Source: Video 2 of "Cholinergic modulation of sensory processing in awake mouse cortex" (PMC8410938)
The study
The authors image membrane voltage across one cortical hemisphere of awake, head-fixed mice through thinned skull, give brief touch stimuli, and test what acetylcholine does by blocking muscarinic receptors or removing cholinergic fibres.

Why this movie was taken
It compares responses to a light 2 ms forepaw vibration (0 ms) in control mice and in mice given scopolamine, a muscarinic antagonist (1 mg/kg i.p., 30 min earlier). Layer 2/3 pyramidal neurons express the voltage indicator VSFP Butterfly 1.2. Maps show acceptor/donor ratio change, averaged over trials and mice: red, depolarised (to +0.5%); blue, hyperpolarised (to −0.5%); white presumably near zero. Dark blue surround is outside the imaged area. Two maps are stacked, with no treatment labels; the upper is probably scopolamine (named first, and noisier, fitting fewer trials), but this is unsure. The green square is presumably bregma. Printed clock −100 to 600 ms, 10 ms per frame. Scale bar probably 1 mm, as in the paper's figures.

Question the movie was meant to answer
Does blocking muscarinic receptors change the size, timing or spread of the cortical voltage response to forepaw stimulation, and if so how?

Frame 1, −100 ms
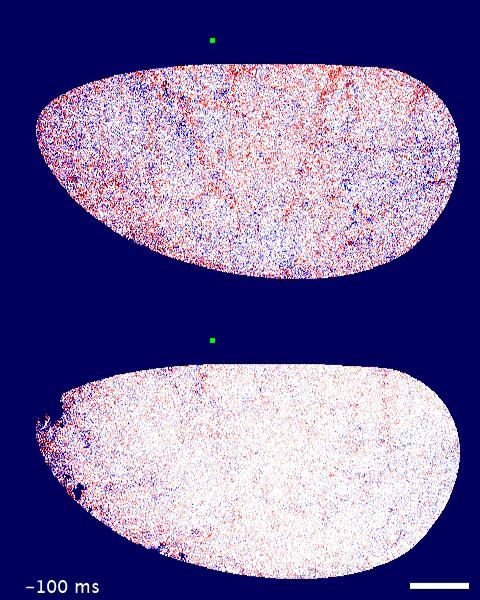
The system is the dorsal cortex of one hemisphere in an awake mouse, probably with the frontal pole at the narrow end and the midline along the straighter edge nearest bregma. VSFP Butterfly sits in the membranes of layer 2/3 pyramidal neurons, so each point reports the summed voltage of many cells, mostly subthreshold and dendritic, rather than single spikes. Forepaw touch is known to travel through the dorsal column nuclei and somatosensory thalamus to primary somatosensory cortex, then through cortical connections to secondary somatosensory and motor areas. Basal forebrain fibres release acetylcholine across this network. Its muscarinic receptors can raise pyramidal excitability by closing potassium channels, but can also restrain transmitter release and recruit inhibition, so the effect of blocking them is hard to predict. Scopolamine given systemically also acts outside cortex.

At 100 ms before the vibration, the cortex is in its baseline state: neither map shows a focal depolarisation in the forepaw area or elsewhere. Ongoing waves are not time-locked to touch, so averaging should largely cancel them. The upper map, probably scopolamine, carries stronger speckle and faint mixed patches; fewer averaged trials could explain these, so they are not evidence that the drug has altered resting voltage.

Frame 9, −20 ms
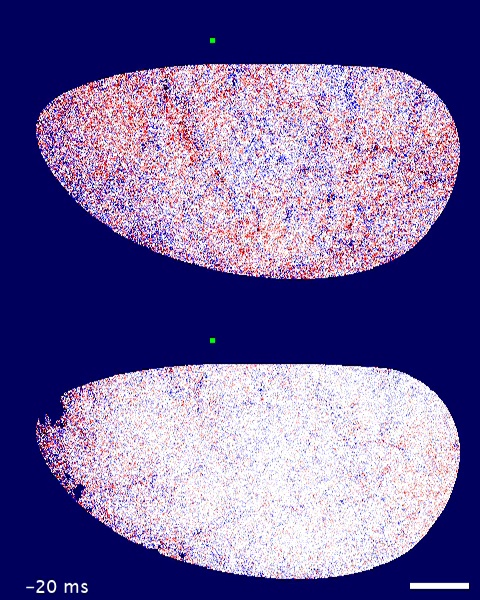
The cortex is still in its pre-stimulus state, and neither map shows a focal depolarisation in the forepaw area. In the upper map, probably scopolamine, layer 2/3 voltage nevertheless wanders in broad patches. Medial frontal cortex and the posterior edge swing from mixed or hyperpolarised toward depolarised by −20 ms, while central cortex near the midline swings the other way. The reversal builds over several frames, mostly after −50 ms, so it is more than pixel noise. Touch cannot be the cause, because the vibration has not yet come.

The patches are probably spontaneous waves incompletely cancelled by averaging. Leftover heartbeat-related signal could contribute, and if each map is referenced to its pre-stimulus mean, slow drift would appear with opposite signs early and late. The lower map stays close to zero, with only a faint similar posterior shift. A drug effect on spontaneous activity is possible but cannot be separated from fewer trials. An evoked response must exceed this drifting background, especially in the upper map.

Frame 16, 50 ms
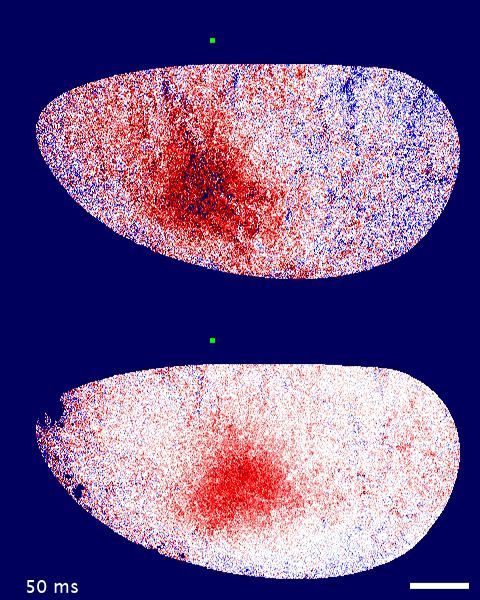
The forepaw input has now reached cortex, and layer 2/3 pyramidal neurons depolarise together in what is probably primary somatosensory forepaw area. Depolarisation is faint at 20 ms, clear in both maps by 30 ms, and still growing at 50 ms. The start fits fast thalamic relay; the continued climb probably reflects recurrent excitation between pyramidal cells, smoothed by the indicator's kinetics.

The lower map's response stays compact while it climbs from about 0.21% at 40 ms to 0.27% at 50 ms. The upper one is stronger, at least 0.43%, and wider, with almost five times as much cortex above 0.15%, reaching frontomedially toward motor cortex. Its core lies where mouse forelimb cortex is expected beside bregma (PMC10097678) and where the paper's other forepaw maps place it. The lower core is the displaced one, about 0.6 mm farther back, so different mice or map alignment probably explain the offset. Dark specks in the upper core are probably off-scale values, not hyperpolarised cells. If upper is scopolamine, muscarinic blockade enlarges and spreads the early response without an obvious delay, perhaps by lifting restraint on transmitter release or weakening inhibition; the earlier frontal drift adds a little to the spread. The upper map's posteromedial hyperpolarisation began before touch and partly follows vessel-like branches, so it is not clearly evoked.

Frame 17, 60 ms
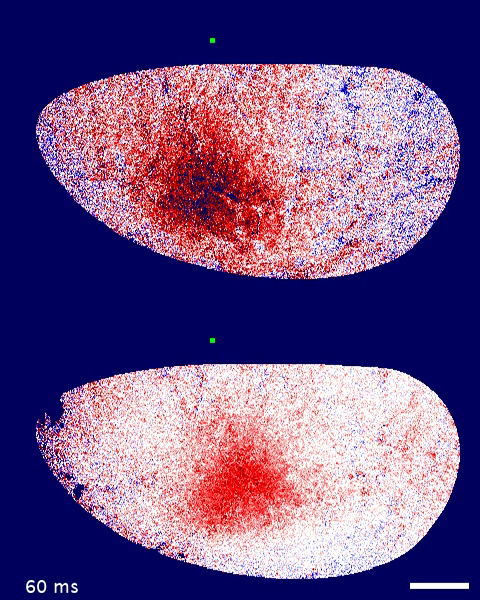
The two cortices now diverge in strength: in the upper map, probably scopolamine, layer 2/3 neurons are still depolarising, while the lower map has nearly reached a plateau at about 0.28%. In the upper forepaw region, the zone of off-scale values becomes larger and denser, by more than half, so its peak is clipped and the true difference in size is hidden. The wider depolarised territory also grows in both maps, but only by about a fifth. In the upper one this includes cortex just behind the focus, where depolarisation more than doubles to about 0.1%. Cells already recruited are therefore depolarising further while neighbouring cortex joins weakly, as expected if recurrent and horizontal connections carry the excitation outward. The lower response keeps about the same strength and core, with a faint extension toward the midline, as if excitation and recruited inhibition are close to balance. Continued growth under muscarinic block would fit weaker or later inhibition, or stronger recurrent transmission, but this signal cannot tell which.

The thin pale and dark branches in the upper response are probably vessels, not silent cells. Posteromedial hyperpolarisation there weakens slightly and becomes patchier, which fits background drift better than touch-evoked suppression.

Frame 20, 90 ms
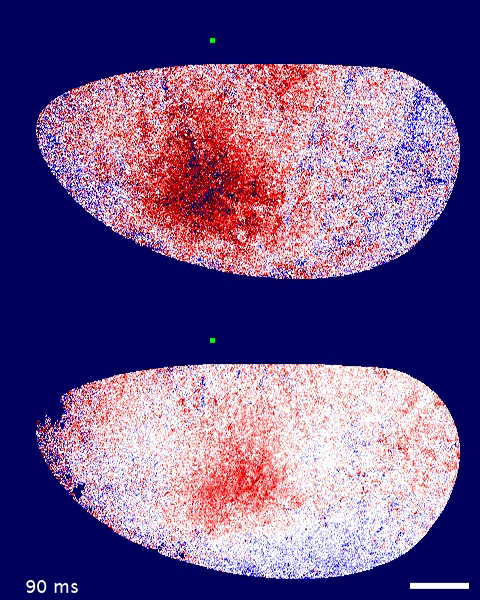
Both cortices have passed their peak and the forepaw area is starting to repolarise, but from very different levels. In the lower map, probably control, layer 2/3 depolarisation holds until about 70 ms, then weakens, and its strong core shrinks toward the original focus by 90 ms. In the upper one, probably scopolamine, off-scale values are densest around 70 ms and thin out by 90 ms, yet the forepaw region stays strongly depolarised, including its frontomedial arm. Muscarinic block therefore seems to enlarge the response more than delay its turnover; clipping prevents comparing decay rates. Recruited inhibition and fading recurrent drive probably repolarise both.

Lateral and posterolateral to the lower map's focus, a band over whisker cortex becomes weakly hyperpolarised from 70 ms. The same band appears at the same time in the paper's other forepaw maps, and its site matches the focus of the paper's whisker map, so it is probably touch-evoked surround inhibition or withdrawn excitation rather than drift. In the upper map the same strip is depolarised instead, peaking at 70–80 ms and still positive along the rim at 90 ms, as if spreading excitation outweighs surround suppression there. A midline patch behind bregma also depolarises in the upper map by 90 ms, but earlier drift makes its link to touch uncertain.

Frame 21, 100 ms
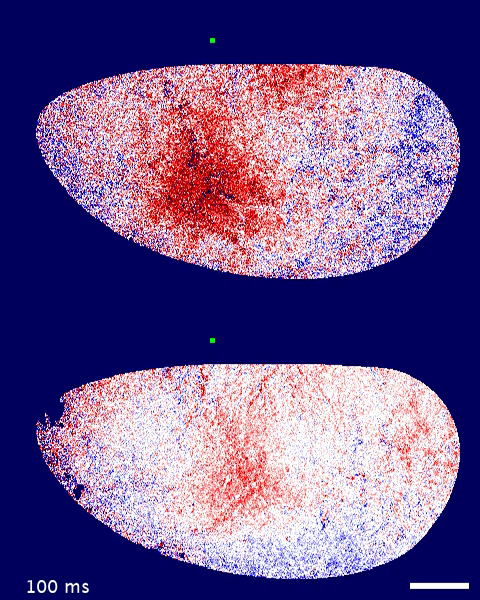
Repolarisation continues in both cortices, and the remaining depolarisation retreats toward the forepaw area. In the upper map, probably scopolamine, about half of the off-scale values go within 10 ms. Those left mainly follow vessel-like branches, so most of the core is no longer clipped, and its layer 2/3 neurons average about 0.38%. In the lower map, probably control, the focus has fallen to about half its peak, leaving a faint band toward the midline. The control response is thus nearer baseline, but the upper one started higher, so this does not show slower decay under muscarinic block.

Hyperpolarisation also becomes more widespread: in posterior cortex in the upper map, where much of it was already present before the peak, and anterolaterally in the lower map, where the lateral band over whisker cortex persists. The upper whisker cortex is only now falling to baseline, so it lags the lower one. Recruited inhibition or a shared drop in excitation could explain these losses. The upper midline patch behind bregma, probably near retrosplenial cortex, strengthens while the forepaw area declines, so it is not simply spread from the focus; late recruitment and spontaneous activity both remain possible.

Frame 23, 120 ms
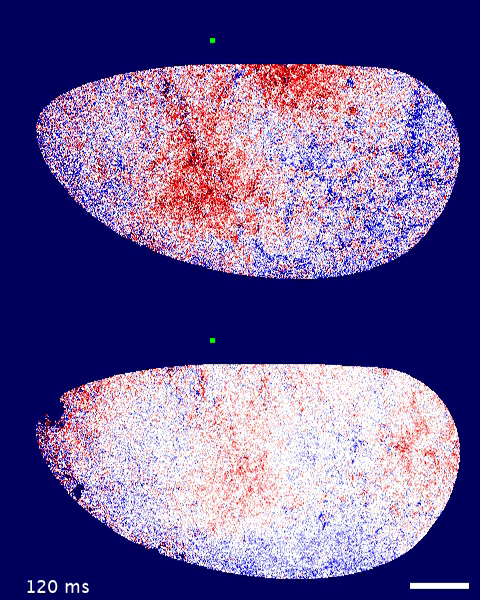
Repolarisation now dominates both forepaw areas. With clipping nearly gone in the upper map, probably scopolamine, its decay can be followed: layer 2/3 neurons at the focus fall from about 0.38% to 0.23% within 20 ms, and the active zone contracts from all sides, most strongly from behind and from the midline. The lower focus, probably control, fades to a faint remnant. The enlarged response is therefore actively turned over and not held as a plateau, so whatever repolarises cortex, probably recruited inhibition plus failing recurrent excitation, still works under muscarinic block.

Hyperpolarisation spreads behind the upper focus and along the posterolateral rim, where a lateral band resembling the lower map's now appears, some 40 ms later. A weak patch also forms behind the lower focus. The paper's other forepaw maps show both features, so this is more likely a touch-evoked after-phase than drift alone.

The upper midline patch strengthens by 110 ms and persists as the forepaw area falls, so it follows its own time course. The lower map has only a faint, fading positivity there, leaving its cause open.

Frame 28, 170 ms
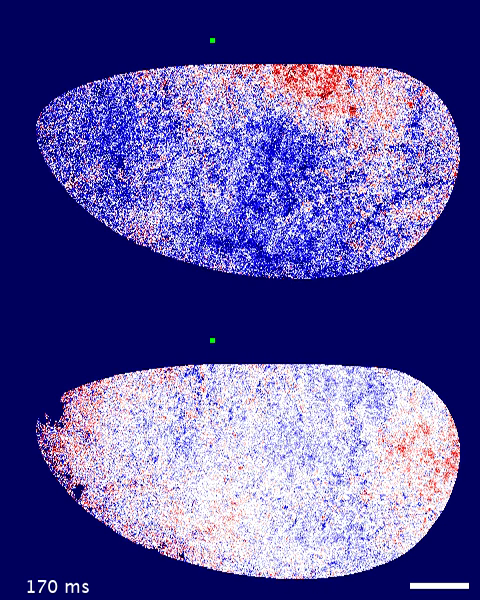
The upper cortex, probably scopolamine, passes from excitation into widespread hyperpolarisation. Its forepaw focus fades through 140 ms, is near zero around 150 ms and is below baseline by 170 ms. Cells in front of, behind and lateral to the focus go negative first and end up more strongly hyperpolarised than the focus itself. Frontal cortex never matched the focus's depolarisation, so local after-hyperpolarisation of the strongly driven cells cannot explain it all. A network-wide loss of excitation or slow, possibly GABA-B, inhibition fits better; muscarinic block could add to it by leaving potassium currents unsuppressed, but drift may also contribute.

The lower map, probably control, loses its focus by about 140 ms and develops only weak hyperpolarisation, mainly centrally and medially behind the focus. Its lateral band fades slowly and anterolateral cortex returns toward zero. The paper's other forepaw maps pass through the same sequence, so a weak after-phase is probably the normal sequel to touch, which the upper cortex shows in exaggerated form. The upper midline patch stays depolarised as it contracts posteriorly, so the hyperpolarisation is not uniform across cortex.

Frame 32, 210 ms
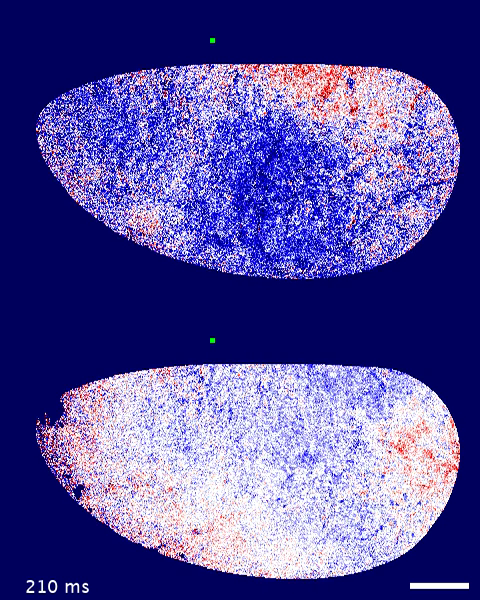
In the upper cortex, probably scopolamine, hyperpolarisation deepens and gathers into one broad central-to-lateral zone, mostly behind the former forepaw focus. Scattered negative patches there merge between 170 and 200 ms, then change little by 210 ms. Frontal cortex does not deepen with it and looks slightly weaker at the end, so the two regions no longer follow one common time course. Because the deepest point lies beside the focus rather than on it, intrinsic after-hyperpolarisation of the most strongly driven cells is an unlikely sole cause. Slow GABA-B inhibition or a shared loss of recurrent excitation fits the timing better, but large spontaneous swings remain possible in this noisy map.

The lower cortex, probably control, stays only weakly hyperpolarised centrally and medially, so the late difference is mainly one of depth. A weak anterolateral depolarisation persists in the lower map and now forms a patch in the upper one too; late sensory-motor activity could cause it, as could drift. The upper midline patch remains depolarised but fades somewhat by 210 ms.

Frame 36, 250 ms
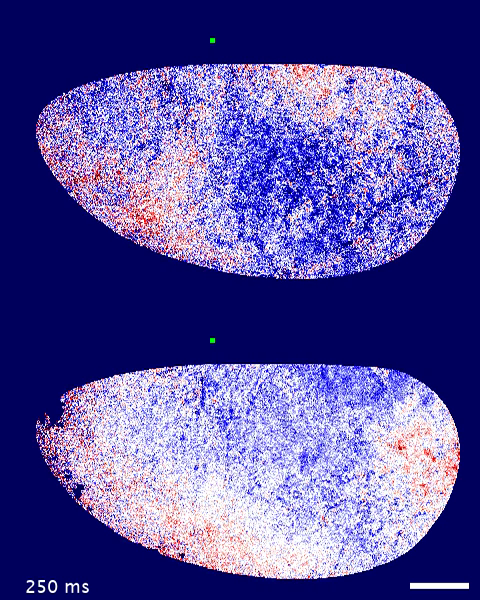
The upper cortex, probably scopolamine, begins to recover from its frontal side while hyperpolarisation moves backward. The anterolateral patch strengthens and widens from about 230 ms, and by 250 ms depolarised layer 2/3 neurons reach posteromedially toward the former forepaw focus. The central hyperpolarised zone withdraws from this front, but posterior cortex becomes slightly more negative. Such front-to-back movement suggests a slow wave crossing connected areas rather than inhibition simply wearing off everywhere at once. Renewed thalamic or corticocortical drive after the silent phase could produce it, as could movement following touch or spontaneous activity, which this averaged signal cannot separate.

In the lower cortex, probably control, the anterolateral depolarisation stays weak and changes little, while medial hyperpolarisation behind bregma deepens modestly. The upper midline patch there has faded almost to baseline, with only a thin depolarised strip left along the midline. Weak anterolateral positivity in the lower map lies near the upper patch, but the paper's other forepaw maps show little or none there, so a late touch-related component at this site remains unproven.

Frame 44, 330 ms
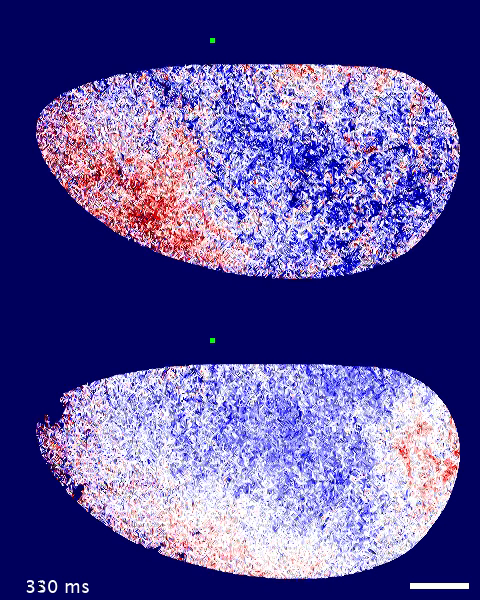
The upper cortex, probably scopolamine, enters a second, frontal phase of excitation, while the cortex behind it stays hyperpolarised. Layer 2/3 depolarisation anterolateral to the former forepaw focus strengthens quickly to about 300 ms and fills much of lateral frontal cortex. It then rises more slowly, reaching about 0.33% at its strongest by 330 ms. Its posterior border hardly advances, so these cells depolarise further mostly in place; this weakens my earlier idea of a wave travelling backward. The hyperpolarised zone thins somewhat laterally but persists centrally and posteriorly.

The site, about 3 mm lateral and 1 mm in front of bregma, is probably orofacial or lateral motor cortex, so late sensory-motor feedback or a face or limb movement after touch could drive it. Muscarinic block might favour such rebound. Spontaneous frontal swings appeared before touch too, but were several times smaller.

In the lower map, probably control, anterolateral depolarisation stays weak, while hyperpolarisation deepens and broadens centrally. Its posterior depolarisation follows vessel-like branches, so blood-related signal probably contributes at these late times.

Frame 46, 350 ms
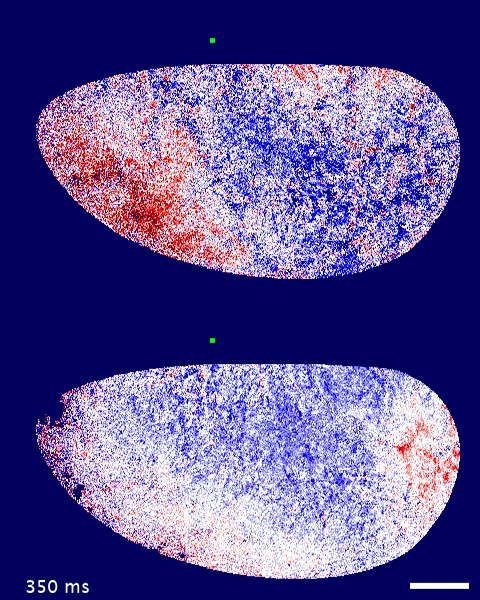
The upper cortex, probably scopolamine, continues its slow frontal build-up. Layer 2/3 neurons in lateral frontal cortex depolarise further, with strongly active territory growing most between 340 and 350 ms, and off-scale values speckle two cores, one anterior and one lateral. Depolarisation also creeps backward along the lateral rim, but its medial border beside the former forepaw focus hardly moves. The late phase is therefore not a simple replay of the touch response; it probably recruits lateral motor and orofacial networks through feedback or movement, though spontaneous activity remains possible. Behind it, hyperpolarisation persists but looks patchier and slightly weaker, as if recovery were starting.

The lower cortex, probably control, shows no matching increase: its central hyperpolarisation and weak anterolateral depolarisation are nearly unchanged. No comparable frontal phase appears in the paper's other forepaw maps, so it belongs to the upper group rather than to forepaw touch in general. The lower posterior signal still follows vessel-like branches, so slow blood-related changes may contribute at this latency in both maps.

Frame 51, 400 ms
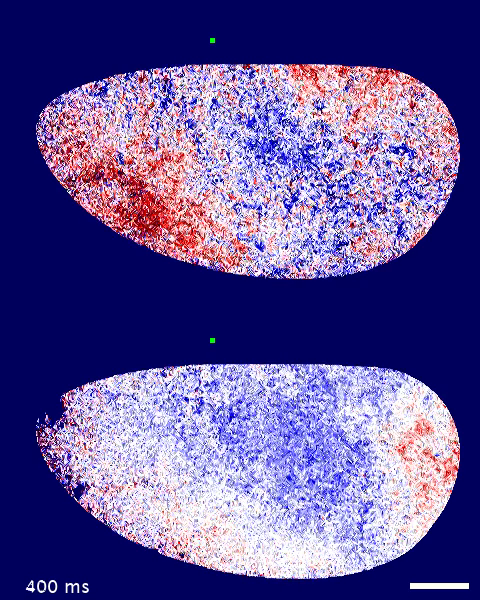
The upper cortex, probably scopolamine, now recovers from hyperpolarisation while frontal excitation reaches its late maximum. Lateral frontal layer 2/3 neurons climb to almost 0.4% at their strongest around 390 ms, but their territory grows only slightly. From about 370 ms, the hyperpolarised zone loses its lateral and posterior parts, leaving mainly a central patch behind the former forepaw focus by 390 ms. Because recovery comes from several sides while the frontal border stays nearly still, inhibition is probably fading or recurrent drive returning locally, rather than the frontal activity sweeping backward. The posteromedial patch, probably near retrosplenial cortex, depolarises again, which suits a slow spontaneous rhythm as well as a late response.

The two off-scale cores I described at 350 ms now join along one curved, vessel-like line, so blood-related signal may inflate this late peak.

The lower cortex, probably control, hardly changes: central hyperpolarisation persists and no frontal phase appears. The coarser grain at 400 ms is an encoding effect, not altered neural activity.

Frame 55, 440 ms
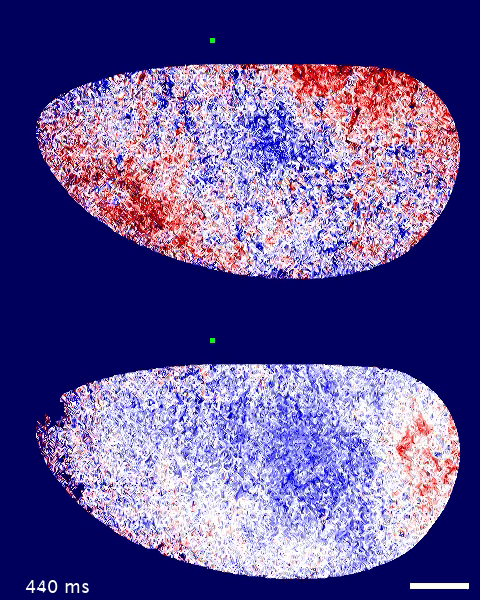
The centre of excitation in the upper cortex, probably scopolamine, now shifts from lateral frontal to posteromedial areas. Layer 2/3 neurons behind bregma, probably in and beside retrosplenial cortex, depolarise more strongly in each frame after 410 ms. Their patch widens along the midline and round the posterior rim, averaging about 0.25% by 440 ms and more at the midline itself. Lateral frontal depolarisation meanwhile weakens modestly and narrows. The cortex between them stays hyperpolarised, so excitation is not sweeping across from front to back; the two regions probably follow separate inputs or a shared slow rhythm.

Scopolamine is known to increase slow delta and theta activity in the EEG (PMC6411103), and such waves would survive averaging if touch reset them or trials were few. A vessel-like off-scale line within the patch means blood-related signal may contribute.

The lower cortex, probably control, keeps its central hyperpolarisation and shows no posteromedial rise; only its faint anterolateral depolarisation fades slightly.

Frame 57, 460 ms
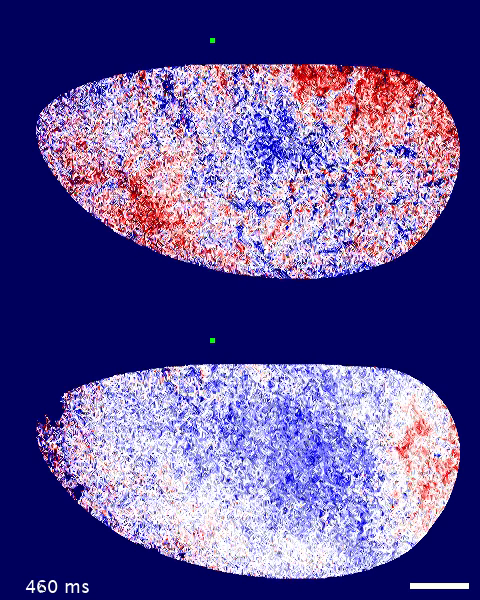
The frontal excitation in the upper cortex, probably scopolamine, is now subsiding while the posteromedial excitation levels off. Lateral frontal layer 2/3 neurons repolarise in place: their strong core shrinks by about half, mainly from its anterior side, leaving moderate depolarisation near the lateral rim. Recurrent or thalamic drive to this region is probably failing, since no hyperpolarisation has replaced it yet. Posteromedial neurons stay at about 0.25% on average without a clear further gain. The two regions therefore do not simply trade activity, which weakens the shared slow rhythm I suggested at 440 ms and favours partly separate inputs, though blood-related signal could hide changes behind bregma.

The central hyperpolarisation holds between them in the upper map, and in the lower one, probably control, it is equally steady. Lasting hundreds of milliseconds, it exceeds fast GABA-A inhibition. It also appears in the paper's other forepaw maps and after whisker touch, so it is neither specific to the drug nor to the forepaw. Withdrawn recurrent excitation, GABA-B currents or a slow haemodynamic component shared by all trials are likelier. The lower cortex shows no late excitation beyond its vessel-like posterior signal.

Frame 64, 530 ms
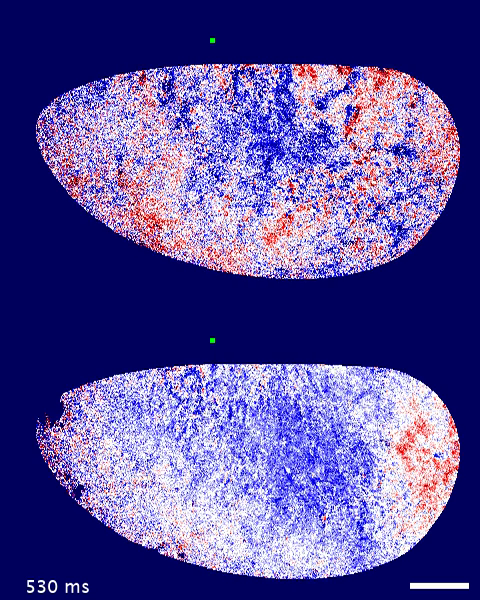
The late excitation in the upper cortex, probably scopolamine, is now collapsing. Posteromedial layer 2/3 neurons hold their level until about 470 ms, then repolarise; by 530 ms only moderate, broken depolarisation remains along the midline and posterior rim. Lateral frontal neurons, which began falling earlier, fade further. Both losses therefore occur in sequence, so a shared slow rhythm with a lag is again possible, and my 460 ms preference for separate inputs was too firm.

The central hyperpolarisation deepens only a little but spreads to the midline and the edge of the fading patch, reversing the front of the formerly depolarised midline zone after about 490 ms. Withdrawn recurrent or thalamic excitation fits better than inhibition left from the touch, which should be waning. Sharp vessel-like streaks of both signs outlast the fading tissue around them, so blood-related signal contributes. A small elongated lateral patch depolarises gradually from about 460 ms, with uncertain cause.

The lower cortex, probably control, hardly changes, keeping its central hyperpolarisation and posterior signal.

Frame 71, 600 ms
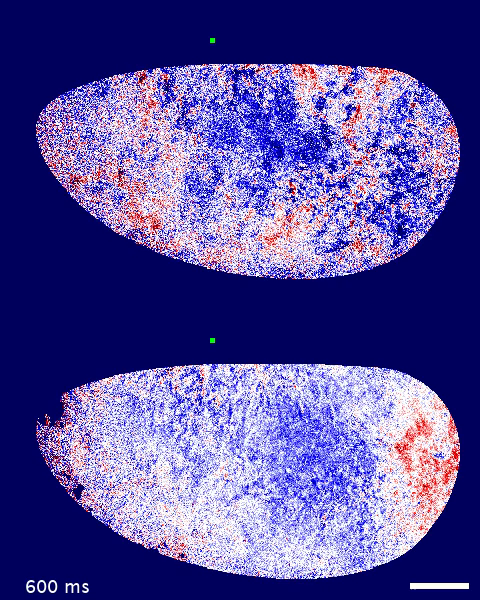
The upper cortex, probably scopolamine, ends the movie in renewed hyperpolarisation rather than at baseline. Central layer 2/3 neurons become more uniformly negative, and a second zone deepens steadily in posterior cortex, as the depolarisation along the midline and posterior rim fades to vessel-like streaks. Lateral frontal depolarisation weakens further, and the small lateral patch persists. Coming this late and after excitation has collapsed, the new negativity probably reflects a shared loss of recurrent or thalamic drive within slow spontaneous activity, though haemodynamic drift may add to it.

The lower cortex, probably control, keeps its weaker central hyperpolarisation, while its vessel-like posterior signal strengthens slightly, supporting a blood-related contribution. The paper's other maps end the same way, so this slow pattern is common to the preparation.

If upper is scopolamine, muscarinic block enlarges and widens the early forepaw response without an obvious delay. That identity gains support because the lower map resembles the paper's other forepaw maps while the upper stands apart. The later swings are less secure, because this map also drifted before touch.

